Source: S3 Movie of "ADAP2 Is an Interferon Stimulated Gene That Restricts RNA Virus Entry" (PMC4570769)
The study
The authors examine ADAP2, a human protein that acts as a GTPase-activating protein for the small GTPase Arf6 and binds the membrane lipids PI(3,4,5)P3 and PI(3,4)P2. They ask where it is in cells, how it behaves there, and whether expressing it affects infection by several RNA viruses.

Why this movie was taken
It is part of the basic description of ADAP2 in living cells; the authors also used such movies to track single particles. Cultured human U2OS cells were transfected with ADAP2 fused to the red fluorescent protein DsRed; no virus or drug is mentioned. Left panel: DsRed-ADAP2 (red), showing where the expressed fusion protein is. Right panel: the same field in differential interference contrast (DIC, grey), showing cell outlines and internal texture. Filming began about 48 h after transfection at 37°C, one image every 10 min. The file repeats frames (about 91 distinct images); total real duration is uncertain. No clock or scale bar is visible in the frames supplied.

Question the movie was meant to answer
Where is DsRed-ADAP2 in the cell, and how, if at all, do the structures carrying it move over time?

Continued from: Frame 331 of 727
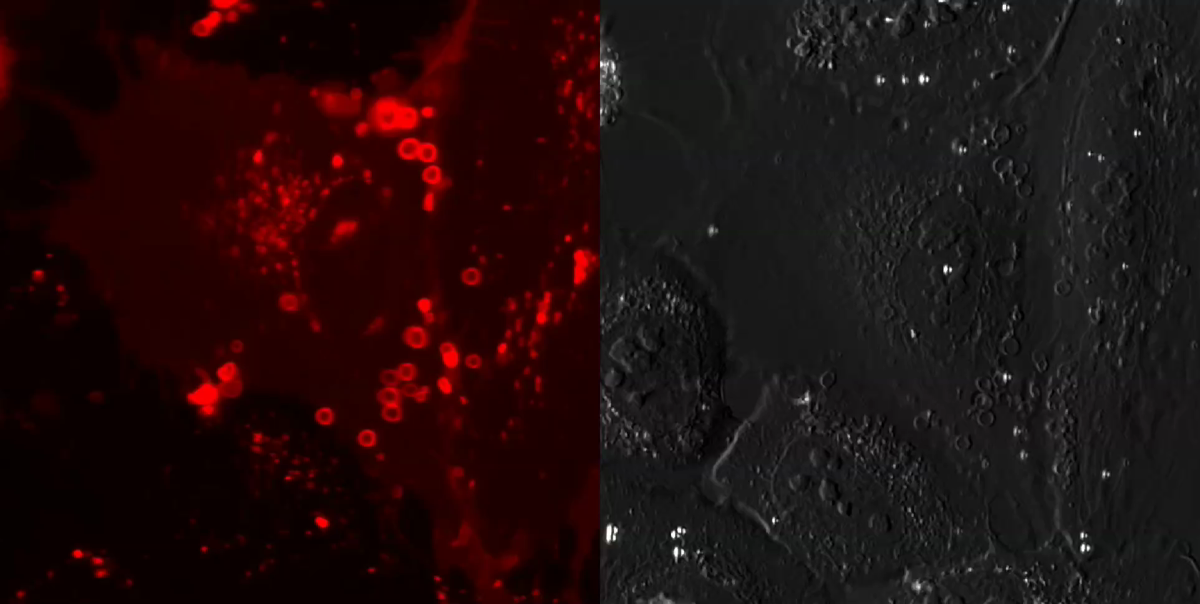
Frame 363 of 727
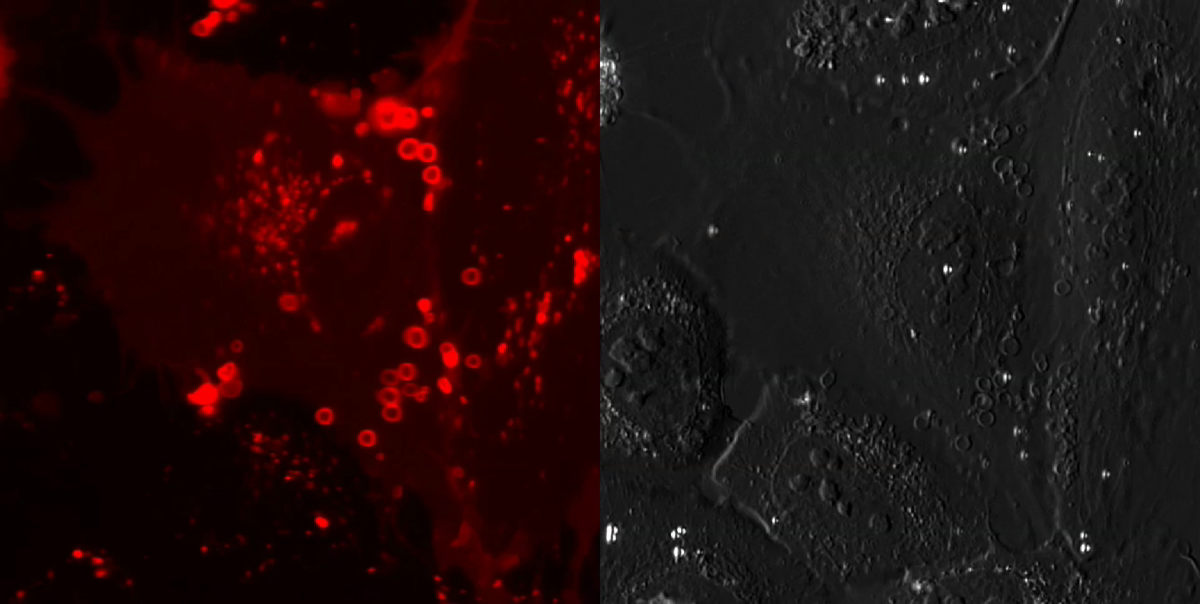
The ADAP2-coated compartments show no detectable change over this interval. The touching chain of three rings, the elongated body below it, the lower-border rings and the individual perinuclear puncta all keep their arrangement, and the vesicles in DIC stay put too. Because these puncta have reshuffled at every genuine step so far, their exact persistence points to a repeated image rather than halted traffic. Stable membrane binding, docking and fusion therefore cannot be judged here.

The sharper DIC texture does help with one structure: beside the leaf-like fold, a round, smooth-walled vesicle overlaps the ADAP2-bearing mass. At least part of that mass is therefore probably a vesicle rather than folded membrane alone, though this does not show that the fold closed to make it. Whether the ring there is truly growing, as I suggested last time, needs a new time point.

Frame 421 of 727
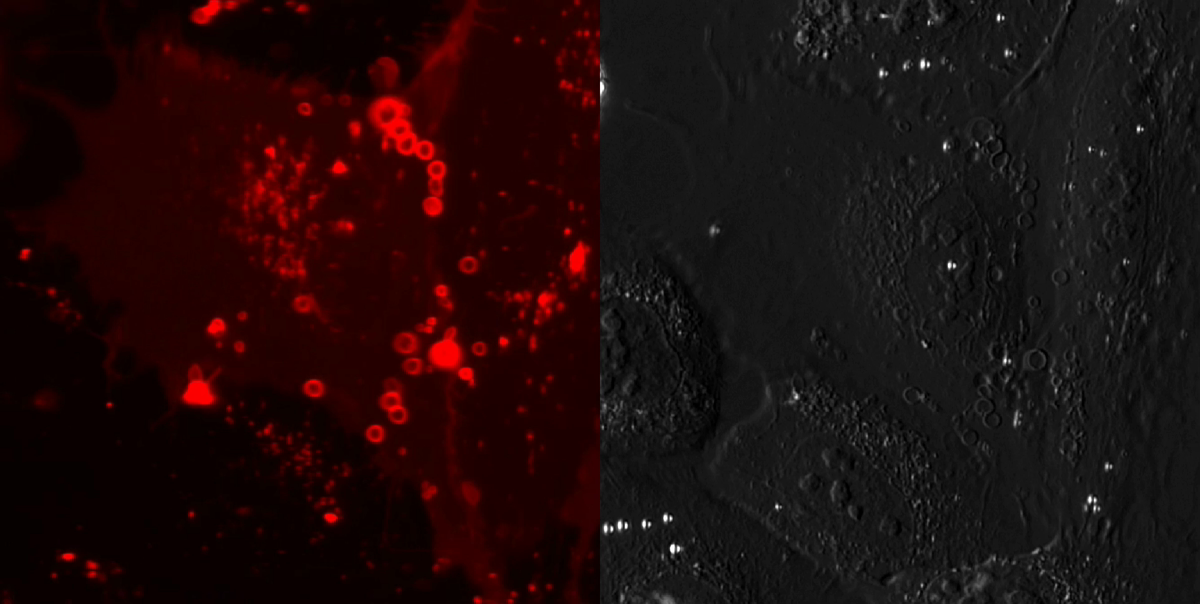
ADAP2-coated vesicles now gather into a longer string at the upper border, and coated bodies move inward from the opposite margin. The upper chain extends from the largest vesicle through smaller rings whose rims mostly stay distinct, so tethering or crowding is likelier than fusion. The elongated body I thought might be a tubule or fold gives way first to two hazy discs, then to a ring and a filled disc, so it was probably vesicles seen partly out of focus.

In the middle cluster, an elongated body becomes a much larger, intense one, with a large round vesicle now at its site in DIC. Swelling or fusion could produce it, but neither was captured.

At the leaf-like fold, bright bodies separate from the marginal mass and lie deeper in the cell, near small DIC vesicles. This supports release from the margin and leaves steady growth of the fold-associated ring unsupported. Puncta briefly line the nucleus's lower edge, then mostly disperse, while others extend alongside the nucleus, probably on microtubules.

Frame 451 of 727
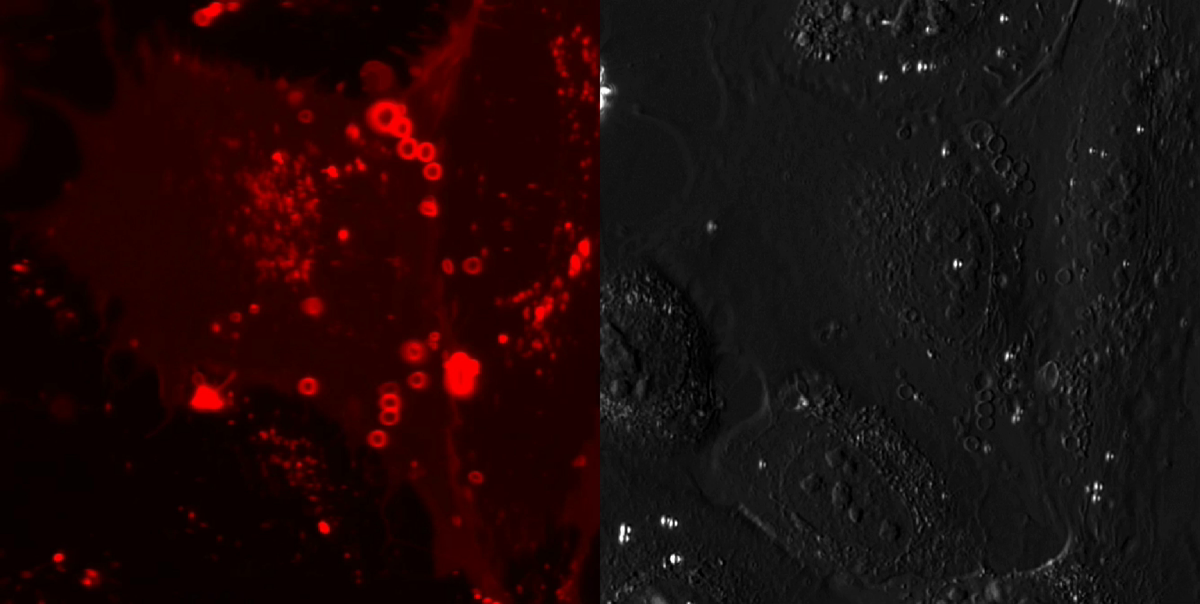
ADAP2-coated vesicles can part after prolonged crowding, so the long upper string is a reversible association rather than a fused compartment. Its upper rings stay in contact with distinct rims, but the lower end breaks off. Where a faint ring and a filled disc lay, one separate vesicle with an uneven, thickened rim remains. Those two may have fused, or the faint ring may have left focus.

In the middle cluster, the intense body becomes taller and lobed as small neighbours vanish from its edge, while DIC shows the large vesicle at this site stretched into an elongated one. A deformed coated vesicle with smaller bodies crowded onto it fits best; partial fusion with them remains possible.

A hazy patch overlying the nucleus gives way to a single compact, bright punctum, which could be small vesicles clustering or one body coming into focus.

Near the leaf-like fold, a row of small rings and dots replaces a bright body and extends toward the ring below the puncta. This could be a cluster dispersing inward, perhaps along microtubules. That ring now looks like a hazy disc, probably through defocus rather than ADAP2 entering its lumen. Puncta also line up between the perinuclear field and the upper string, one with a short tail, suggesting a tubule or movement.

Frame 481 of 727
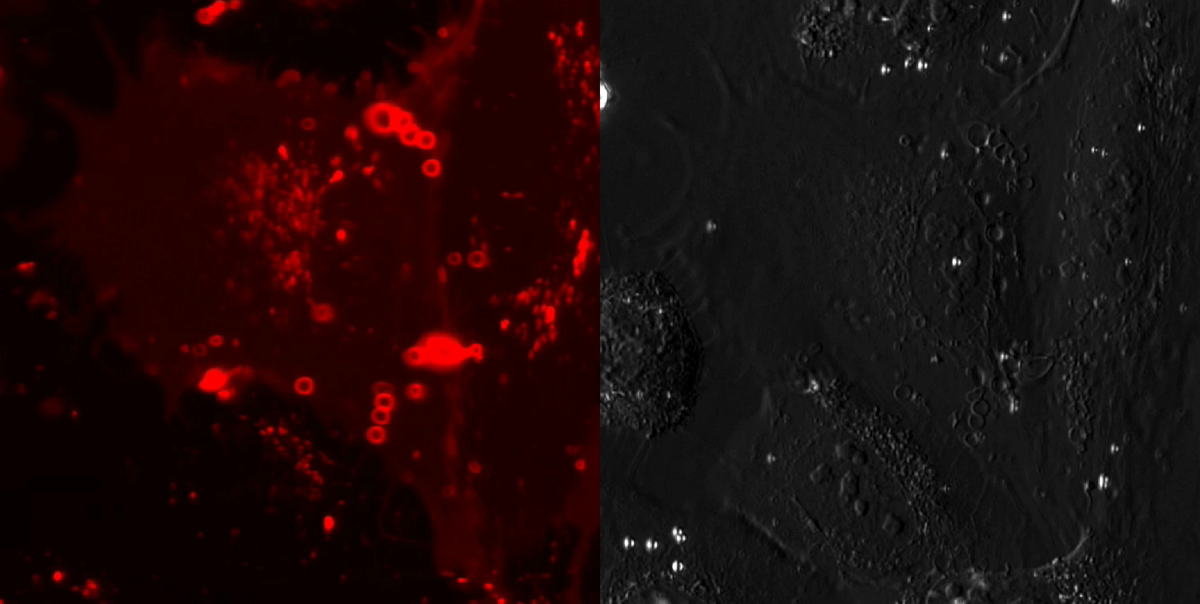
ADAP2-bearing membranes now look more connected by thin extensions, a first hint of how large vesicles and small puncta might exchange material. A fine process links the hazy ring below the puncta to the perinuclear field, and the tailed punctum near the upper string now trails a line into that field. These may be endosomal tubules, though aligned puncta could look the same.

In the middle cluster, the tall, intense mass becomes a spindle and meets a ring that had lain apart. DIC shows a tear-shaped outline there, so the large vesicle beneath the DsRed signal is probably being drawn out, perhaps by the cytoskeleton or by tension along the border. The ring keeps its dark lumen, while a smaller ring marks the opposite tip, so complete fusion is not shown.

The upper string packs tighter as its last ring detaches. The uneven-rimmed vesicle beyond it is gone, while DIC gains a second refractile, ADAP2-poor vesicle at the nuclear edge, where one lay before. Coat loss with inward movement would again fit, but the step is too large to prove identity.

Near the leaf-like fold, projections shorten and small rings lie back toward the margin, weakening my suggestion of inward dispersal.

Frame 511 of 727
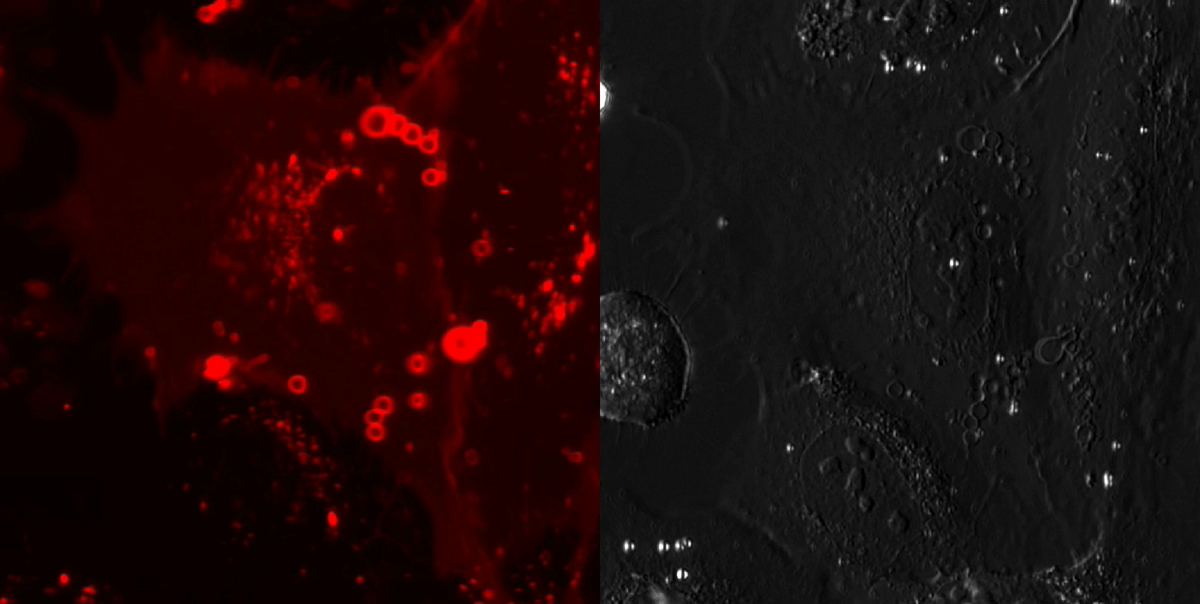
ADAP2-coated membranes round up and separate again in the middle cluster. The spindle becomes a thick-rimmed round body with a small dark centre and a bright cap, and DIC shows a round vesicle with a short tail at that site. ADAP2 therefore probably coats at least one large vesicle there, though fusion among the spindle's parts remains possible. A separate ring now lies near where the spindle's inner tip was; if it is the same ring, their contact was temporary.

Beside the nucleus, puncta form a beaded arc joined by faint threads, strengthening the case for tubular endosomes or transport along shared microtubules. The process linking the hazy ring to this field is less continuous, so that connection was transient or only aligned puncta.

The upper string persists with distinct rims, but its last ring and the detached ring now each carry a small body, suggesting docking or budding. Near the leaf-like fold, fine projections extend inward again, consistent with repeated membrane remodelling.

Outside the vesicle-rich cell, a neighbour with little ADAP2 signal rounds into a refractile sphere with fine retraction fibres. Entry into mitosis is likely, but detachment or death would look similar at first.

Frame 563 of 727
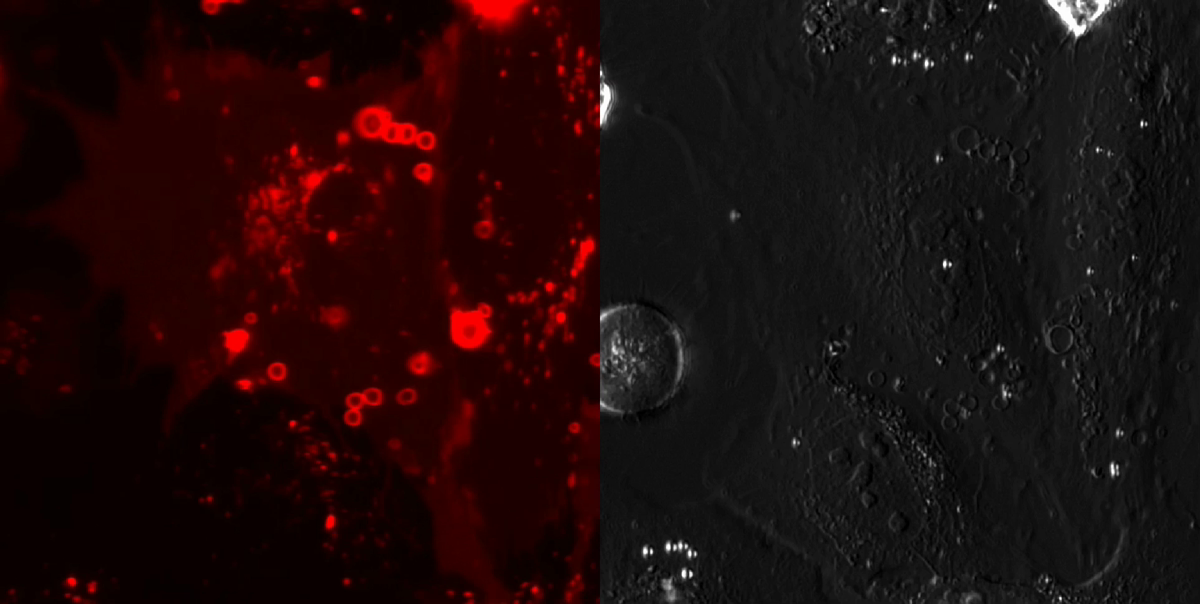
ADAP2-coated membranes separate into more distinct vesicles in the middle cluster. The bright cap on the large body first narrows to a knob, and a small, separate ring then lies there. A docked vesicle detaching or a bud pinching off would both fit. In DIC, the large vesicle loses its tail and looks round, which strengthens the case for a coated vesicle over a solid aggregate; its DsRed rim remains thick and lobed, so other bodies probably still crowd it.

The three touching rings at the lower border swing around one another with rims intact, favouring flexible tethering or crowding over fusion. Near the leaf-like fold, the fine extensions disappear and the bright body moves inward. The upper string stays nearly in place, so this movement is local.

Perinuclear puncta briefly lose their beaded arc, then gather into a meshwork and again line the nuclear edge, probably along microtubules. An intensely ADAP2-positive, compact cell appears nearby; it could be rounding up or dying, but it has no visible counterpart in the vesicle behaviour here.

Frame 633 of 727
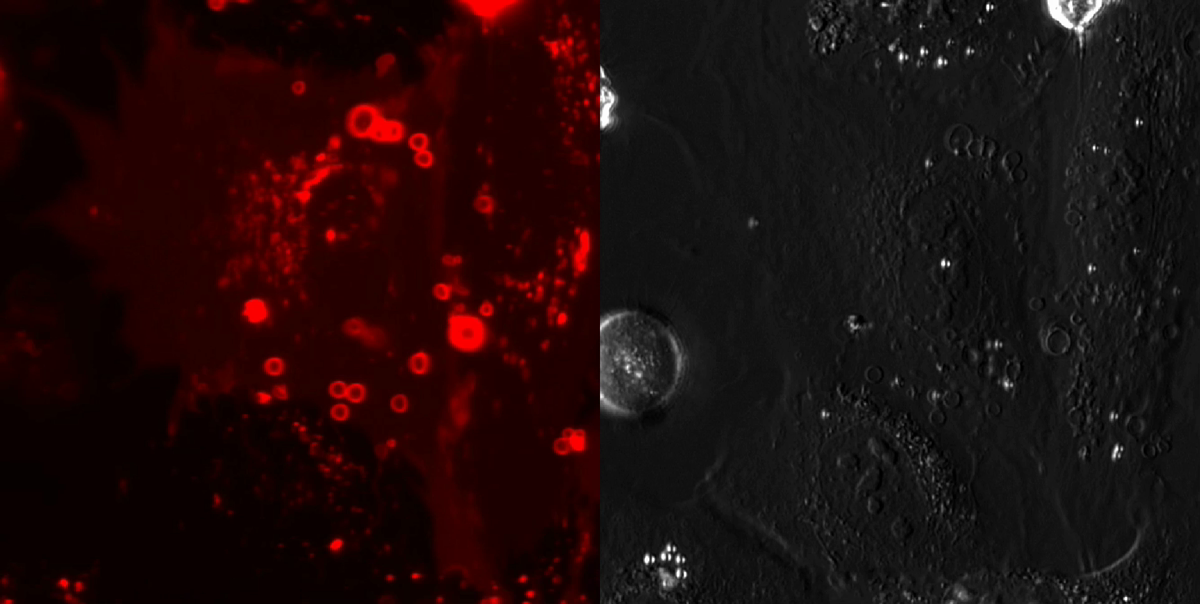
ADAP2-coated vesicles exchange neighbours while most keep separate rims. The fourth ring leaves the upper string and pairs with the detached ring beyond it, so tethering there is reversible and selective fusion is not needed. The string's remaining small rings brighten and overlap more closely, through tighter packing, partial fusion or focus change. At the lower border, one of the three clustered rings slips apart.

The large vesicle in the middle cluster first opens to a wider lumen, with small folds or loops on its rim, then rounds up with an even, thick coat. Nearby, a new ring first lies close to it, then moves away, matched by a small DIC vesicle. Budding or undocking would fit, though arrival from elsewhere remains possible.

The bright body released from the leaf-like fold moves inward again together with a granular DIC cluster, supporting transport of clustered vesicles rather than an ADAP2 haze. Perinuclear puncta condense into a continuous-looking arc along the nuclear edge, perhaps tubular endosomes or vesicles sharing a microtubule.

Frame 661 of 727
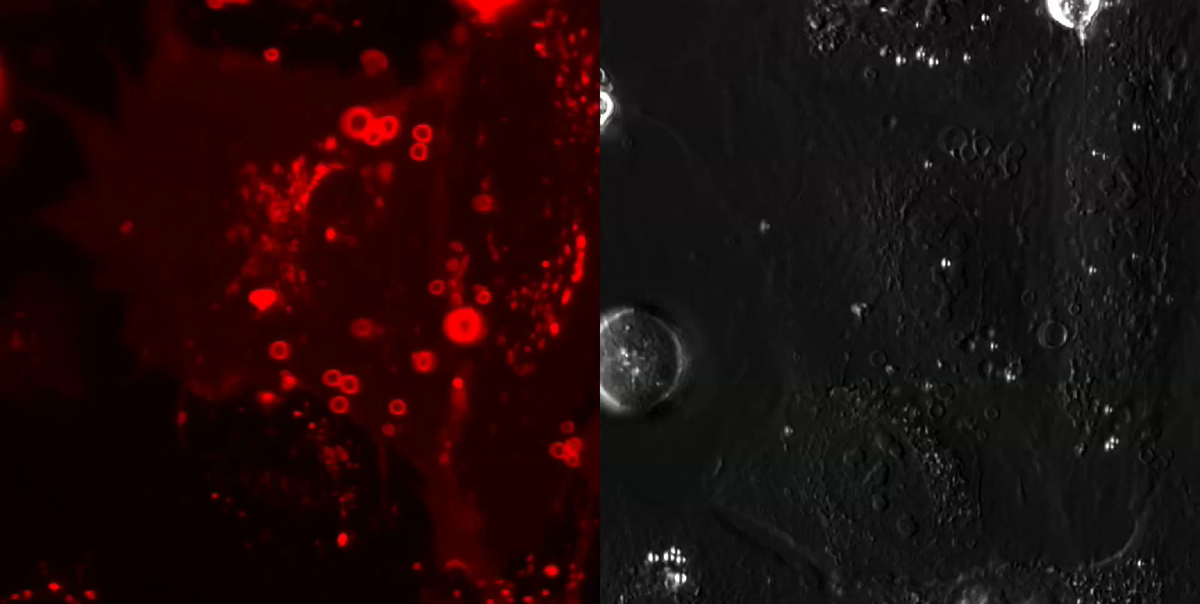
ADAP2-coated vesicles keep separate membranes even after tight packing. The small rings that had brightened and overlapped in the upper string now show distinct rims again beside the largest vesicle, so packing or focus explains that blending better than the partial fusion I considered. The pair beyond them pivots while staying in contact, and the lower-border trio barely rearranges, consistent with flexible tethering.

In the middle cluster, the large vesicle keeps its thick, even coat, while a column of faint ADAP2-positive bodies, one elongated, now extends from near its rim. They could be tubules, incoming vesicles or a fold coming into focus. The fold along the border narrows and carries a bright punctum at its tip, which could be a small vesicle forming or arriving.

The body from the leaf-like fold deforms into a wedge and again moves inward with its granular DIC counterpart, strengthening transport as a cluster. The perinuclear arc persists with a tiny ring at its lower end, while nearby puncta clump, favouring several compartments along a shared track.

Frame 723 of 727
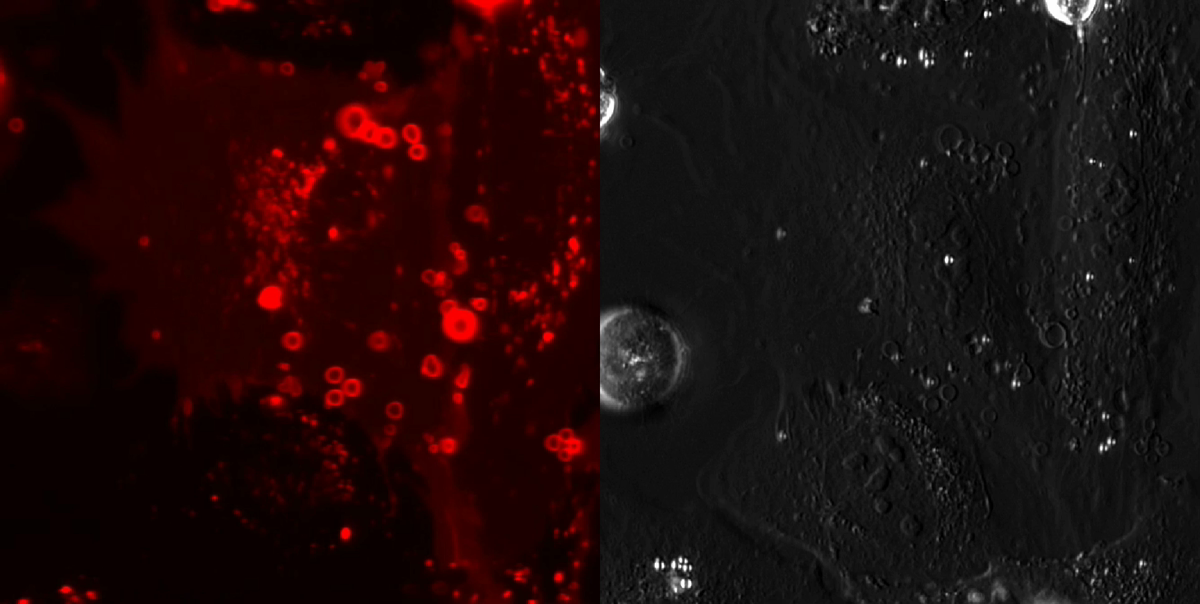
ADAP2-coated vesicles again swap contacts without merging wholesale. The lower-border trio closes into a touching triangle with all three rims visible, and the pair beyond the upper string pivots while staying in contact. In the middle cluster, the large vesicle keeps its thick coat while two small rings come to rest against its rim. The faint column above it resolves partly into small rings, so it was probably a vesicle cluster rather than a single tubule.

Along the border fold, the punctum at the tip gives way to a narrow wedge with a dark slit and a dot below it. The fold could be closing into a vesicle, but closure was not captured. A nearby ring loses its attached body and becomes larger and angular, so fusion is possible, though shape change and detachment would also fit.

The body from the leaf-like fold rounds up and shifts inward again with its DIC counterpart. The perinuclear arc breaks into a short segment and scattered puncta, so it was a transient alignment. Overall, ADAP2 marks slow, long-lived vesicles and fast, small puncta.

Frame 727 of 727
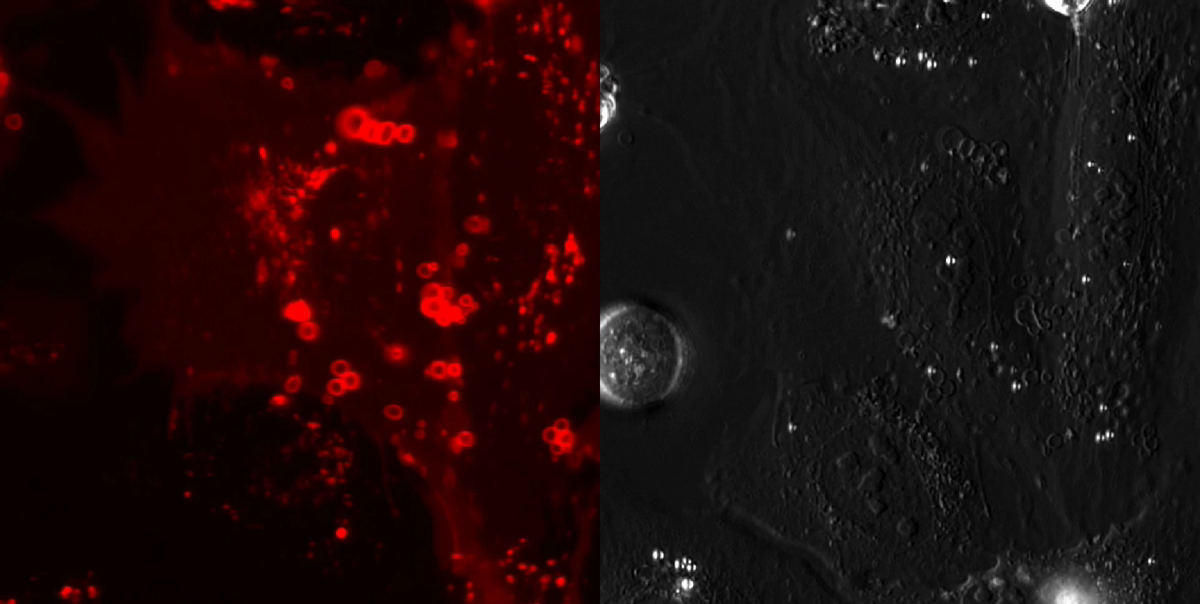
ADAP2-coated membranes reorganise once more, most strongly in the middle cluster. The large, evenly coated vesicle gives way to a tight group of rings and a bright irregular mass, and a looping contour replaces its round outline in DIC. It may have collapsed, tubulated or fragmented while neighbours crowded in, so its earlier stability was temporary.

At the border fold, a small round ring now sits where the slit wedge was. This supports the fold closing into a vesicle, though the step itself was missed. The ring beside it is round again, so its angular shape was passing deformation.

One ring rejoins the upper string while its partner's DsRed ring is lost, and the trio pivots intact. The body from the leaf-like fold moves inward again with its DIC counterpart and now touches a coated ring. Perinuclear puncta form a tapering streak along the nucleus.

Overall, ADAP2 marks mobile vesicle membranes that associate reversibly; formation at the margin is supported, not proven.

